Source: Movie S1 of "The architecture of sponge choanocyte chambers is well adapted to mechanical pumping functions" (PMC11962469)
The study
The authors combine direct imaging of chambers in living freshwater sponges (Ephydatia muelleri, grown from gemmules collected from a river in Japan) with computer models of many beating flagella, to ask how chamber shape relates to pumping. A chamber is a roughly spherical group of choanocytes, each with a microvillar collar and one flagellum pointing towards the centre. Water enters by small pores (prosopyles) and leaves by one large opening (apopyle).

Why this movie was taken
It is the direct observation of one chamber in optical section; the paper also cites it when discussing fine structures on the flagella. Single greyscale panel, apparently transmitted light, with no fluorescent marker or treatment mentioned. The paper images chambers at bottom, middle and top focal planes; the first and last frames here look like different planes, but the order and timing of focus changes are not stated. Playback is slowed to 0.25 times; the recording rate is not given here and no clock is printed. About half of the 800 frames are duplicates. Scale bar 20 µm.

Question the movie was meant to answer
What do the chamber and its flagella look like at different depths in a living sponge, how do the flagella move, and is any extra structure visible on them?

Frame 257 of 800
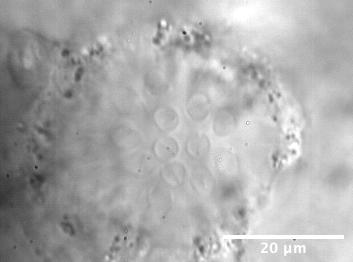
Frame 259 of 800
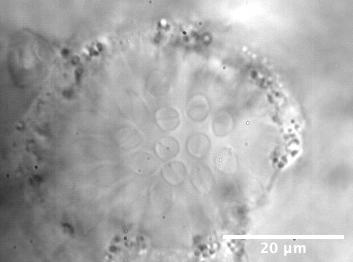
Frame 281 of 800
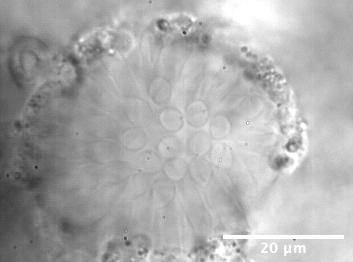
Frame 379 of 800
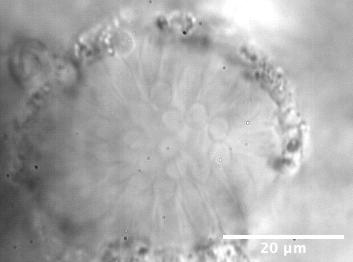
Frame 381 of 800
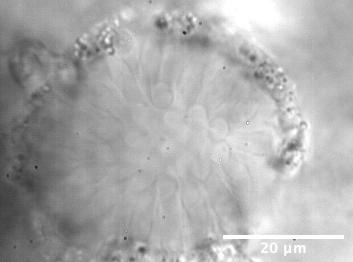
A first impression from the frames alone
Collar rims separated near the wall appear to touch at a deeper level. At frames 1 to 137 the collars are isolated rings with clear gaps of about 2 µm. At frames 297 to 365 the remaining rims look contiguous, meeting at points and forming a chain, before they fade by about 394. Earlier notes say only that the collars come closer. Contact just before the tips end would mean the gaps narrow or close distally. That could hinder water from bypassing the filter even without a separate gasket. Contact is inferred from overlapping outlines at limited resolution. No gasket is resolved.

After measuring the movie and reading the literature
Converging sponge collars: some meet, some stay apart
In one living sponge chamber, all eleven measured pairs of neighbouring filter collars were visibly apart near the wall, five of them closed to below what the microscope can separate further in, and at least one other pair was still more than a micrometre apart when last seen sharply, so whether collars truly touch or seal remains untested.

Whether the collars of a sponge's feeding cells touch matters because water passing between them would escape the filter. What this movie cannot test comes first: physical contact, the depth of the collar tips and water flow. It shows one chamber, unlabelled, without a stated focus step.

The movie is a stepped focus series. At the second plane 0 of 11 neighbouring pairs were closer than 0.4 um, the distance below which two rims cannot be told apart here. At the third, 4 of 5 traceable pairs were below it, and a fifth pair, D-F, had closed during the move. Thus 5 of 11 became unresolved. C-H and F-G are the best cases, since fits and line profiles agree. A-B is weaker because one profile search disagreed, and D-F is a broad dark patch that partly flickers like a flagellum. In the named chain, B-C remained resolved at 0.50 um, so one of its three links did not close.

Other pairs did not close in view. D-E stood 1.22 um apart with both rims sharp, and its line profile agreed. E-F was 1.90 um apart by fit alone. A-D measured 0.74 um, but its profile later merged, so it is not a secure gap. C-E and E-G were still narrowing as E faded. Fading may mark the tips, but that is not shown.

The probable cause is inward convergence of collars of constant width on a curved wall. One pair, A-F, could be followed over three planes and its spacing shrank by nearly equal steps. A single centre of convergence fitted only roughly, so some collars probably lean. Blur of oblique, fading rims may account for the last 0.4 um; two of the rims there had about half their earlier contrast.

The first reader's observation is therefore partly confirmed. Convergence does narrow the spaces, but sealing by contact is not shown, and the D-E gap argues against general closing at the depth traced. The paper already states that a reticulum connects the collar tips and includes it in the model and drawing; its Fig. S1 and Fig. 2 add nothing on spacing. A similar sealing membrane is described in PMC7755389. What is left as new is a set of spacings in one living chamber. Older electron microscopy cited by the authors was not open to me. Labelled, calibrated imaging would settle whether pairs touch and whether the openings are bridged.

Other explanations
1. Overlap by projection or blur of oblique or fading rims. For: P2 contrast low for A and F, outer collars oblique, transmitted light, condenser aperture unstated. Against: NA 1.40 objective, smooth narrowing of A-B while sharp. 40% for the last 0.4 um; under 10% for the whole narrowing.
2. Flagella seen as contact points. For: periodic dots at A-B and D-F. Against: steady C-H line. Accounts for some dots; 15% for the apparent contacts overall.
3. A reticulum joining or pulling tips together. For: source says one connects collar tips. Against: no strand or sheet visible at the open D-E gap, though one could be too fine. Untested; 30% as a contributor.
4. Collars widening inward. Against: widths. Under 10%.
5. Drift. Against: fixed dust spots stay put and changes occur with the focus steps. Under 5%.
6. Open gaps close just beyond the last sharp view. For: focus still settling, tip depth unknown, A-D line profile merges. Against: D-E changed only 1.46 to 1.22 um while A-B went from 2.00 to 0.89. 25% for D-E.

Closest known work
Nearest: PMC11962469 (opened, source): same movie and species; says a reticulum connects collar tips. Left as new: only the spacing of 11 neighbour pairs against focus and the mix of closed and open pairs in one chamber.
PMC7755389 (opened, passages): Sollas' membrane joins collar tips in leucon sponges; Sycon appears to lack a solid gasket but shows local mesh between collars. Same sealing question, different sponge, no live rim spacing in passages read.
PMC4237394 (opened, passages): apopylar cell velum touches collars in Tethya by SEM; not collar to collar.
PMC6481868 (opened, passages): 3D EM of homoscleromorph choanocytes; no collar contact in passages read.
PMC4942974 (opened, passages): freshwater sponge; links between microvilli of one collar.
PMC12184493 (opened): vane and leakage debate; no spacing.
PMC6364629: tried, unavailable. Mah et al. 2014 on S. lacustris, cited by the source, not opened, so older electron microscopy may already show this.

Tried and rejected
Tracking H through the focus move: lost (contrast <2). Automatic two-minimum search: picks inner features for A-B and A-D. First resolution simulation had truncation minima; replaced by Gaussian rims. Inscribed openings of 2.24-2.73 um use hand-placed centres and equal circles, so are not used as evidence. A check added perturbed seeds, windows and filters; it withdrew the idea that A-D is a secure open gap only when combined with the a check profile, and left B-C, C-E and E-G as not closed or undecided. A calibrated tip depth could not be obtained.

